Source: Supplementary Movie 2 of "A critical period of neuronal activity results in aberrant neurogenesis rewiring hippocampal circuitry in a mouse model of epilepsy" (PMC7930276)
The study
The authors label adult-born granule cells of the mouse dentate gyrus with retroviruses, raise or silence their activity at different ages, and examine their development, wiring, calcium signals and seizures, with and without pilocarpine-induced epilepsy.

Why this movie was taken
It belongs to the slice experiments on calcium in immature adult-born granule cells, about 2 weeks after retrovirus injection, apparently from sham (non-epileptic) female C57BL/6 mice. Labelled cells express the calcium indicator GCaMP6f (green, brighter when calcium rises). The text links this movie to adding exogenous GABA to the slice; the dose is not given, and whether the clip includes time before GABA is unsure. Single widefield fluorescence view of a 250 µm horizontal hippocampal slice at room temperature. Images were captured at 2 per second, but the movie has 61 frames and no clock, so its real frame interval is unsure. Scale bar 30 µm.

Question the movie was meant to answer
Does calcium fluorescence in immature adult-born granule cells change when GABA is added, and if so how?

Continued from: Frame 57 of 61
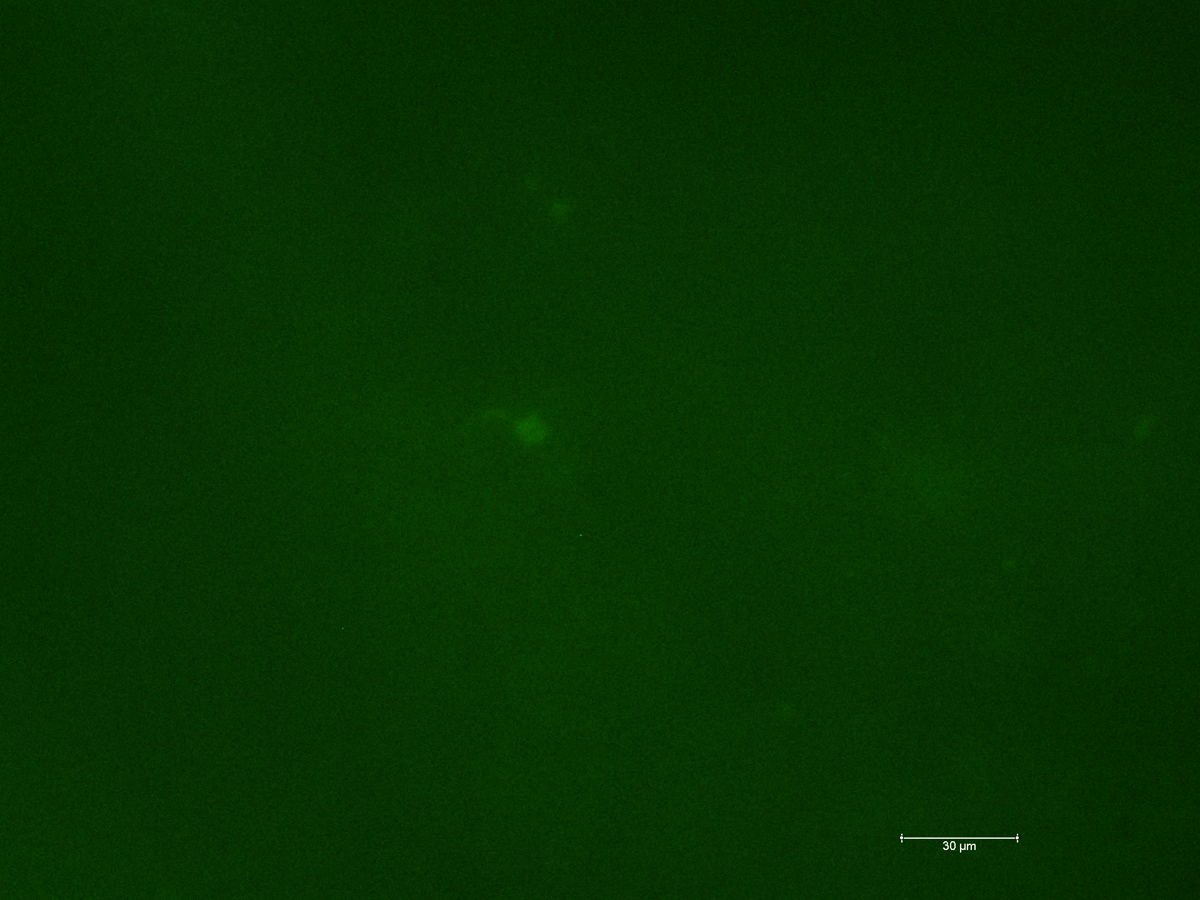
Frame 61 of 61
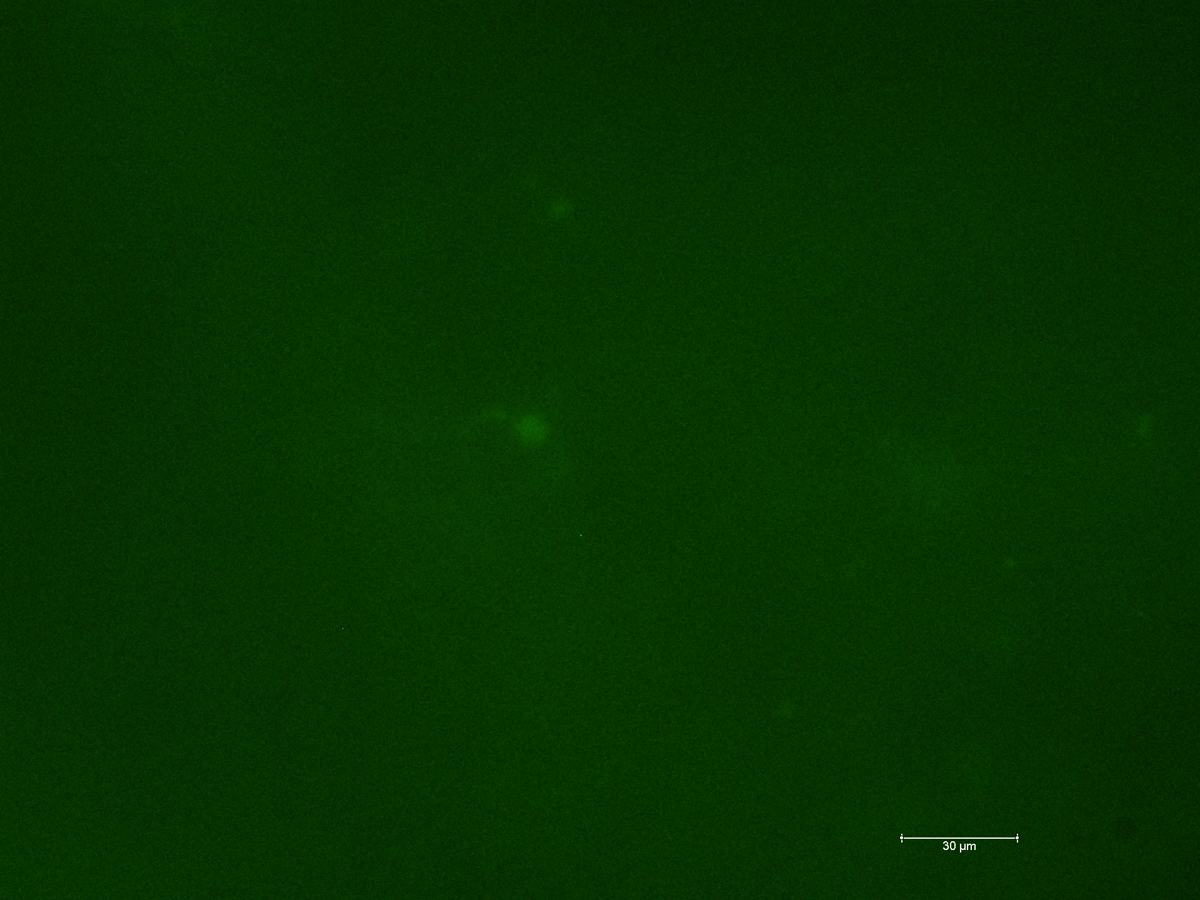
The immature granule cell ends the movie with its calcium still raised, close to its highest level, about 22 seconds after the rise if the original capture rate was kept. Its soma shows no clear decay or new wave, and the adjoining process, probably a dendrite, stays faintly visible. A few very faint specks elsewhere in the slice stay as dim and as steady as before, so they do not show other cells joining.

The movie therefore shows one cell passing from near-undetectable GCaMP6f signal, through one small transient, to a lasting elevation that rippled and slowly grew, while the other labelled spots stayed nearly steady. If GABA arrived just before the large rise, the direction fits the depolarizing GABA known in young neurons and argues against simple inhibition of this cell. The steady spots could be out of focus, debris, or cells already high in calcium, so they do not measure how common the response is. Without a marked GABA time, the cause remains an inference, and with no recovery in view, reversibility is untested.

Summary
Adult-born granule cells about two weeks old are known to receive mainly GABAergic input and to keep chloride high through NKCC1 (PMC3539683). Opening GABA-A receptors can therefore depolarize them, open voltage-gated calcium channels and brighten GCaMP6f. Times here assume the original 2 frames per second.

From frames 1 to 9 no soma showed raised calcium. At frame 10 (4.5 s) one small soma and its adjoining process, probably a dendrite, gave a faint transient that mostly faded over the next second or so. At frame 17 (8 s) the same cell began a much larger rise that took one to one and a half seconds. From then until frame 61 (30 s) calcium stayed high for about 22 s, but not flat: it dipped by about a quarter at frame 36, rebounded higher, peaked again near frames 40 and 46, and ended about a third above its early level. The other spots stayed nearly steady. Such a long elevation outlasts GCaMP6f decay, so calcium entry probably continued in varying amounts. Lasting GABA-A depolarization would explain it, but the movie measures neither voltage nor chloride.

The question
Partly. Calcium fluorescence rises in one presumed immature granule cell and stays high: frames 1 to 9 are quiet, frames 10 to 12 hold the small transient, frames 17 to 20 the large rise, and frames 20 to 61 the elevation with its waves and slow climb. The direction is what depolarizing GABA predicts, and simple inhibition would not produce it. It is not a foregone result: in younger rat granule cells, bath GABA depolarized the cells slightly yet lowered their calcium (PMC7084234). A focus shift is unlikely, because the other spots stayed steady.

However, GABA addition is not marked, and the small transient before the large rise may mean that the cell was already active on its own. A companion recording (Supplementary Movie 3) shows the same field and cell in a condition I could not confirm. There the cell gives only two brief, small transients, each up to about a third of the early level here and fading within about 2 s. Brief events are thus part of this cell's repertoire, and the sustained elevation is what sets this movie apart. One cell cannot show how common the response is, and no recovery is seen. A control addition without GABA and a GABA-A blocker are needed to establish cause.

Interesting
First, the raised calcium fluctuated (troughs near frames 36, 42 and 48) while other spots did not. Soma and process fell and rose together, so I am confident that the waves are real, but not of their cause. Bursts of firing, calcium-activated potassium channels or store release could produce them. The fast dips also argue against a cell that simply cannot clear calcium. Faster imaging with patch recording, and block of L-type or BK channels, would separate these.

Second, the process was relatively further along than the soma at frame 17 and dipped proportionally more at frames 36 and 48. A thin dendrite with much membrane for its volume should behave this way, and such calcium could influence its growth. I am moderately sure of the deeper dips, less sure of the earlier rise, which rests on one frame, and not certain that the process is a dendrite. A structural label, fast line scans and local GABA puffs would show where calcium starts.

Third, calcium in the soma and process climbed by about a third between frames 18 to 30 and 51 to 61, although the background dimmed. I am confident of the climb. Growing depolarization, denser firing, store release or tiring clearance could cause it. A longer recording with GABA washout and a lower-affinity indicator would test whether it levels off and reverses.

